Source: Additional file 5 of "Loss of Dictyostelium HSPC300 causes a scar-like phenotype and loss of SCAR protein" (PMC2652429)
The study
HSPC300 is the smallest of five proteins in the SCAR/WAVE complex, which links signalling to actin polymerisation through the Arp2/3 complex. The authors disrupted the hspc300 gene in Dictyostelium and examined the mutant's movement, growth and development.

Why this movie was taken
It belongs to a set filmed in the same assay, with wild-type cells (Additional file 3), scar-null cells (4) and hspc300-null cells (5, this one). Vegetative hspc300-null cells (the paper's main line is IR55, made in the NC4A2 strain) are placed in a folate gradient, folate being the attractant, under a thin layer of agar. Single panel, phase contrast, no fluorescent marker. 40 frames; the caption gives one frame every 30 s, played at 10 frames/s, but the Methods give 10 s for this type of assay, so the interval is uncertain. There is no printed clock, scale bar or arrow showing the gradient direction.

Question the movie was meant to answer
How do cells without HSPC300 move in a folate gradient, and what are their shape and protrusions like?

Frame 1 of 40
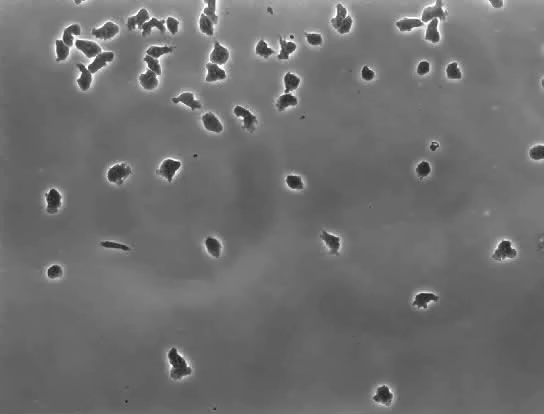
These are growth-phase Dictyostelium amoebae, which hunt bacteria by sensing the folate they release. A G-protein-coupled folate receptor signals towards Rac, and active Rac switches on the SCAR/WAVE complex (SCAR, Abi, Nap1, PIR121 and HSPC300). In normal cells this complex drives Arp2/3 to build branched actin, which pushes out broad pseudopods, while myosin II helps pull in the rear. These cells lack HSPC300, so the movie tests whether they can still extend pseudopods and turn them into directed travel beneath the agar, which confines and flattens them.

At the start, the cells are attached and irregular in outline, so their cortex can still be deformed without HSPC300. Many are compact, with blunt lobes, small knobs or ragged, spiky margins; a few are elongated, and few show a single broad front. The ragged edges could be small actin protrusions, blebs or trailing membrane that has not retracted, and phase contrast in one frame cannot separate these. The cells share no obvious orientation. They are crowded, some touching, along one side and sparse beyond it, probably because they are spreading from the loading well towards folate, but a still cannot establish direction or speed.

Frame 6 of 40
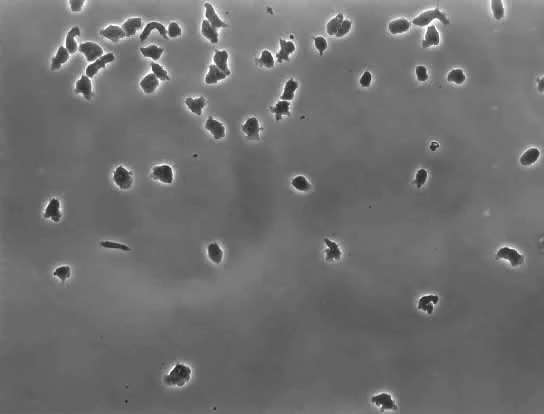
The mutant cells can still remodel their cortex and move in one shared direction. Most isolated cells shift by about a third to half of a body length over these five frames, largely away from the crowded side, while the specks between them stay fixed, so this is not stage drift. The shared direction suggests that folate sensing still biases them, although spreading from the crowd could look similar over so few frames.

Movement comes with piecemeal shape change rather than one persistent broad front. The large, isolated elongated cell draws its narrow rear, on the side facing the crowd, into a rounded body, so contraction, probably through myosin II, still works. Other cells swap lobes or become ragged. One leading cell pushes blunt points forward while its rear margin stays smooth, so its projections cannot all be trailing retraction fibres. Some residual actin assembly or blebbing probably supports these small protrusions.

The thin rod I may have counted among the elongated cells neither moves nor deforms, so it is probably debris or an inactive cell.

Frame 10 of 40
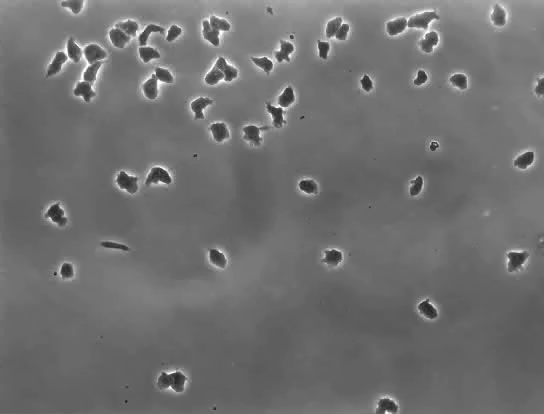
The mutant cells reshape constantly while they travel: most isolated cells advance by about a quarter to half a body length, again largely away from the crowd, though one small cell goes mainly sideways and slips slightly back. The repeated bias fits folate guidance, but spreading from the crowd remains possible. Protrusions form and retract without consolidating into a lasting front, which could follow if loss of HSPC300 cripples SCAR-driven Arp2/3 activation, though normal amoebae also replace their pseudopods often.

One cell at the edge of the crowd lengthens a thin side spike, by about half a body length over five frames, while its body hardly moves sideways, so the spike is probably an actively growing filopodium-like extension rather than a retraction fibre. Formins could build it without SCAR. Elsewhere, a notched cell becomes a compact oval and another becomes an arch, so the cortex can still contract and relax.

The large isolated cell now has a deep cleft between two lobes. It may be dividing, lobing or actually two touching cells, which makes my earlier reading of simple contraction less certain.

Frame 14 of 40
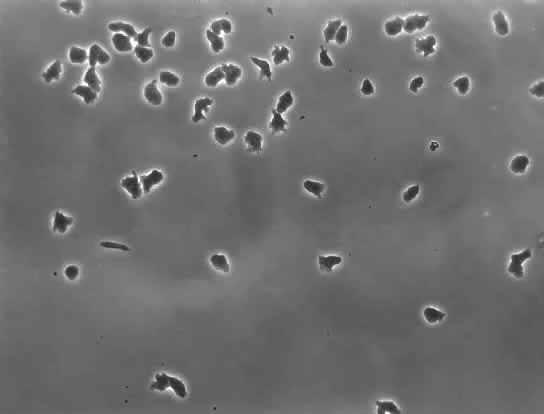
The mutant cells keep moving down the same path without building a stable front. Most isolated cells gain roughly a quarter to a third of a body length, and a few nearer half, away from the crowd. Even cells with no close neighbours share this bias, which makes folate guidance more likely than simple jostling, though dispersal from the crowd is not excluded. The steering signal therefore probably survives, whatever has happened to the protrusive machinery downstream.

The thin side spike on the cell at the crowd's edge fades to a trace within one frame while its body advances past it, so it was a short-lived extension that gave no lasting direction. Another cell stretches into a two-lobed form, and one becomes nearly round, showing that the cortex still deforms and relaxes. Two neighbours converge until they touch, and one raises a narrow projection beside the contact.

The large cleft cell's halves now behave differently, one ragged and spiky, the other smooth and elongated. They are probably separate touching cells or daughters still joined late in division; no nuclei are visible to decide.

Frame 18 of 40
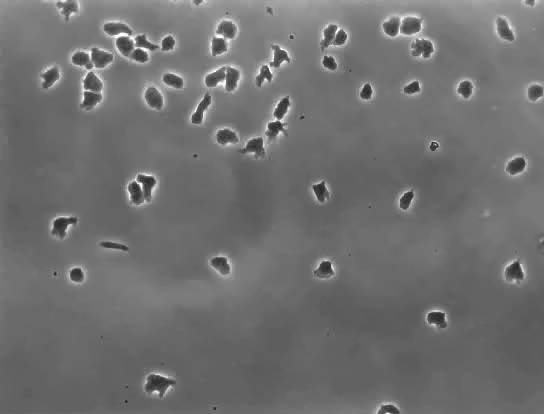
The mutant cells keep moving away from the crowd, most isolated ones by between a sixth and a half of a body length, and the rear now seems to do much of the visible reshaping. One tapered cell at the crowd's edge pulls in its long trailing point within a single frame, and the forked cell at the far side draws in its rear arm to become a compact wedge. Contraction of the cortex, probably by myosin II, therefore works without HSPC300. Two isolated cells briefly show a pointed rear and a wider leading side, a front-rear polarity consistent with folate guidance. Small spikes still come and go: one cell broadens and grows a thin sideways extension over about two frames.

The large cleft cell closes its deep cleft and becomes one spiky body with shallower notches, shifting by nearly half a length across the common path rather than along it. It was therefore more likely a single lobed cell than two cells or separating daughters, although overlap cannot be ruled out. It might be multinucleate. By contrast, the touching pair keeps a clear boundary and does not fuse.

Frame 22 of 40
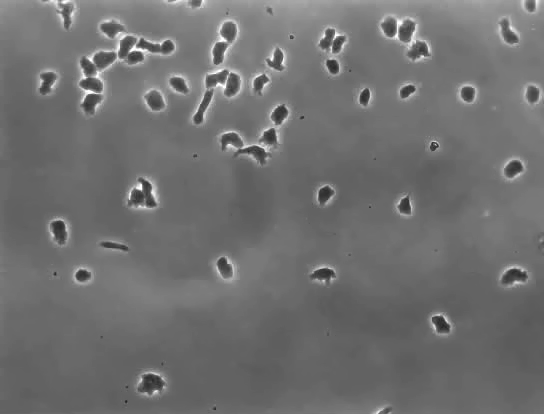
The mutant cells can form a wider leading side for a few frames, but it brings no burst of travel. Two isolated cells that had pointed rears pull those points in and spread sideways into shallow crescents, ragged along the leading edge, yet advance only about a quarter of a body length. Rear contraction probably pushes cytoplasm forward, while residual actin assembly or blebbing shapes the ragged edge. A broad front is therefore possible without HSPC300, but changeable.

A neighbouring isolated cell takes up the same pointed-rear, wide-front form, and the touching pair broadens on its leading side while the rear of one partner narrows. This shared polarity supports folate guidance.

Elsewhere, shape change does not become progress along the common path. The slender cell at the crowd's edge thins to a stalk with a rounded end that barely advances, and one cell bends into an arch. The large spiky cell loses its side arm and shifts by about a third of a length sideways, with almost no gain away from the crowd.

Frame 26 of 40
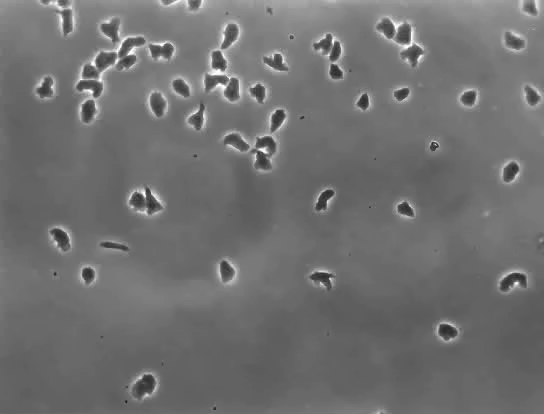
The mutant cells pull in long rears and shift that material forward, but the fronts this produces do not last. The stalked cell at the crowd's edge shows it best: over four frames its stalk shortens to a point while its rounded end widens into a triangular leading side. The rear shortens by roughly twice as much as the front gains, so contraction, probably by myosin II, outpaces protrusion in this cell. One touching partner likewise sharpens its rear and widens its front, while the boundary between the pair persists. A spread cell in the trio below the crowd withdraws its long side arm and becomes compact.

The two isolated crescents do not consolidate. One narrows around a forward projection; the other bends into an arch, its two side lobes ahead of a lagging middle. Uncoordinated residual actin assembly, or local blebbing, could explain this. The large spiky cell smooths its margin and shifts mostly sideways. Most isolated cells still gain about a fifth to a half of a body length away from the crowd, so their direction holds even while their fronts change, as folate guidance would predict.

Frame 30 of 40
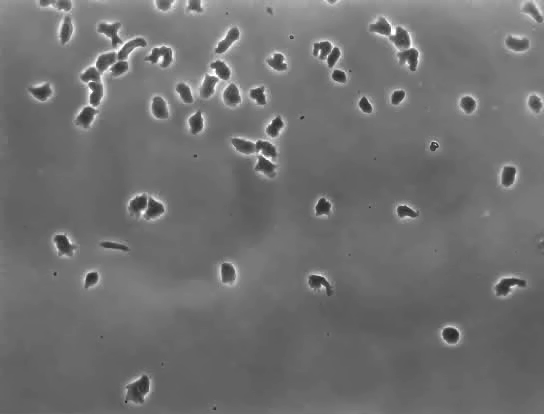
The mutant cells finish pulling in their rears, and some of the retracted material goes into width and rounding rather than travel. The stalked cell shortens its narrow tail step by step over four frames to become a compact diamond, its front only slightly further on. One touching partner likewise shortens its pointed rear into a broad triangle, while its neighbour develops a notch on the leading side; the boundary between them persists. Contractility, probably through myosin II, still outpaces protrusion in these cells.

Competing lobes are resolved slowly. In the far arched cell, one lobe becomes the bulky body while the other thins into a sideways arm, suggesting that cytoplasm is drawn towards one side without a broad front forming. The large isolated cell turns angular and spiky again.

A leading cell becomes smooth and nearly round, perhaps a pause in protrusion or pre-division rounding. The small cell that had been travelling mainly sideways extends a narrow point away from the crowd and begins to turn that way, a reorientation that folate guidance could explain. Most isolated cells keep moving in that same direction.

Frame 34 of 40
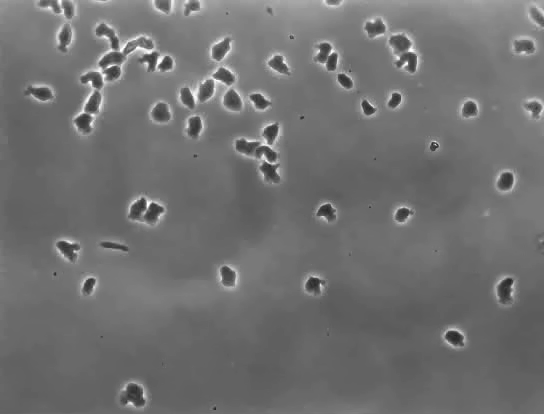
Several mutant cells now abandon side arms. The far arched cell draws in its sideways arm within about two frames and becomes an upright, notched body; the next isolated arched cell retracts an arm that had pointed towards its direction of travel and shifts the opposite way sideways. The losing lobe is therefore withdrawn whether or not it points forward, so contraction, probably through myosin II, clears protrusions that residual actin assembly does not sustain.

The smooth, rounded leading cell lengthens and roughens on its forward side without splitting, so a pause in protrusion now fits better than pre-division rounding. The small cell that had been going sideways now heads away from the crowd, with its narrow end in front.

At the crowd's edge, an arched form parts within one frame into two bodies, which stay separate. It was built from two cells, one round and one stalked, that were still distinct before they met around frame 20, so this is most likely touching cells coming apart rather than division or tearing. Movement away from the crowd continues in nearly every isolated cell.

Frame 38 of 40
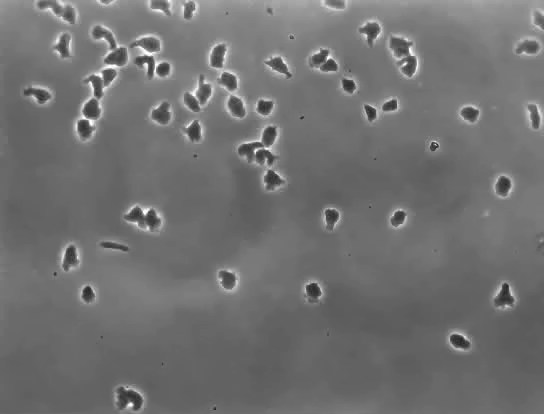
Once competing lobes are cleared, some mutant cells regain a simple polarity, and for some of them travel follows. The far cell that had drawn in its sideways arm narrows its rear and widens its leading side into a triangle, advancing about a quarter of a body length. The lobed cell near the rod likewise withdraws its arm, becomes tall and tapered and gains more than a third of a length. The small cell that had turned goes furthest, about two thirds of its length, behind a pale, rounded cap that bulges from its leading side and then darkens as the body fills it. Such a cap could be a bleb or a clear pseudopod; contraction, probably through myosin II, may push cytoplasm into it.

Polarity is not uniform: one isolated cell ends with a narrower leading side than rear. Within the crowd, a cell acquires a thin rear-facing stalk whose tip nearly stays put as the body creeps on, so it is probably an unretracted tail; rear retraction can lag too.

The large spiky cell reopens a cleft over several frames and becomes arched, strengthening the case for one repeatedly lobing cell. Steady movement away from the crowd remains consistent with folate guidance.

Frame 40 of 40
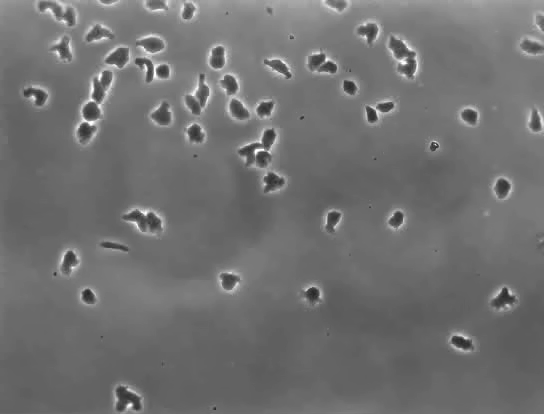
The mutant cells end as they began, reshaping their cortex as they travel. The far triangular cell, which I read as regaining a simple polarity, spreads into three blunt arms as its rear shortens, so that front was only transient. Withdrawal still works: an arched cell in the crowd pulls in the arm reaching toward its neighbour within one frame, and a notched cell in the touching trio loses its side arm and rounds up. The large spiky cell deepens its cleft into leg-like lobes. In the crowd, the stalked cell lengthens forward while its tail tip stays put, supporting an unretracted tail. Another cell there gains a waist, from early division or simple lobing.

Over the whole movie every followed isolated cell ends further from the crowd, on a fairly straight path, so steering survives without HSPC300. Wild-type cells in the same assay hold a similar direction and go only slightly further per frame, but they are larger, with longer, branching lobes; the clearer deficit here is in protrusion size. Known work shows WASP-built pseudopods and extra blebs keep scar-null cells moving toward folate at somewhat reduced speed (PMC5800805), and either may do so here.

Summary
In wild-type Dictyostelium, folate receptors signal through Rac to the SCAR/WAVE complex, whose Arp2/3-built actin pushes out pseudopods while myosin II helps retract the rear. These cells lack the complex member HSPC300, without which SCAR protein is undetectable in Dictyostelium (PMC3119050). The movie lasts about 19.5 min at 30 s per frame, or 6.5 min at 10 s.

From frame 1 the cells are compact, lobed or ragged. By frame 6 (2.5 min, or 50 s) most isolated cells move away from the crowd, and they continue to the end, covering roughly two to three body lengths on fairly straight paths. Small spikes come and go throughout. Around frames 18–22 (8.5–10.5 min, or about 3–3.5 min) some cells form pointed rears and wider fronts, then pull the rears in and spread into shallow crescents. In frames 22–34 (10.5–16.5 min, or 3.5–5.5 min) stalks and side arms are withdrawn, probably through myosin II, and one small cell turns from sideways travel to the common direction. By frame 40 an apparently repolarised cell has spread into three arms.

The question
The movie answers largely, with its controls. Cells without HSPC300 are irregular but compact, with blunt lobes, short spikes and occasional broad fronts that do not last (frames 14, 22, 34 and 40). Their direction is strong: every followed isolated cell ends further from the crowd, and about 95% of four-frame steps go that way, as often as in wild type. Wild-type cells are not massed along one side in their movie yet move the same way, so folate guidance is the better explanation than dispersal, although no gradient is marked.

If scale and interval match, the mutant covers about 85–90% of the wild-type distance per frame (ranges overlap), and not less per body length. The clearer difference is shape: wild-type cells are about a third larger in outline, longer and more branched, and also change front often, so unstable fronts alone do not mark the mutant. The few scar-null cells are also compact and seem slower. Absolute speed cannot be given without a scale, but ordinary cell size and published speeds of about 6–8 µm/min (PMC5800805) would fit a 10 s interval better. The molecular cause is inferred, not seen.

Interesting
1. Short spikes, including some on leading sides (frames 6–18), and a pale leading cap on one small cell (frames 35–37) form without HSPC300. Formin-built filopodia, WASP-driven pseudopods or blebs could explain them; in scar-null cells blebs increase (PMC5800805). I am confident that they form, but not of their type. Image LifeAct with a membrane marker, then inhibit formins or Arp2/3.

2. One large cell opens, closes and reopens a deep cleft (frames 10–40). It could be a multinucleate cell or simply a lobing one. My confidence is low. An arched form that parts into two (frames 30–31) is not good evidence for fission, because its two halves were separate cells before about frame 20. Label nuclei and membrane, and count nuclei in the mutant and wild type.

3. A touching pair stays together from frame 14 to 40 while both partners move the same way. Adhesion may hold them, or shared guidance may leave them side by side. The association is clear and its cause unknown. Compare contact times with wild type, with and without folate, and after blocking adhesion with EDTA.

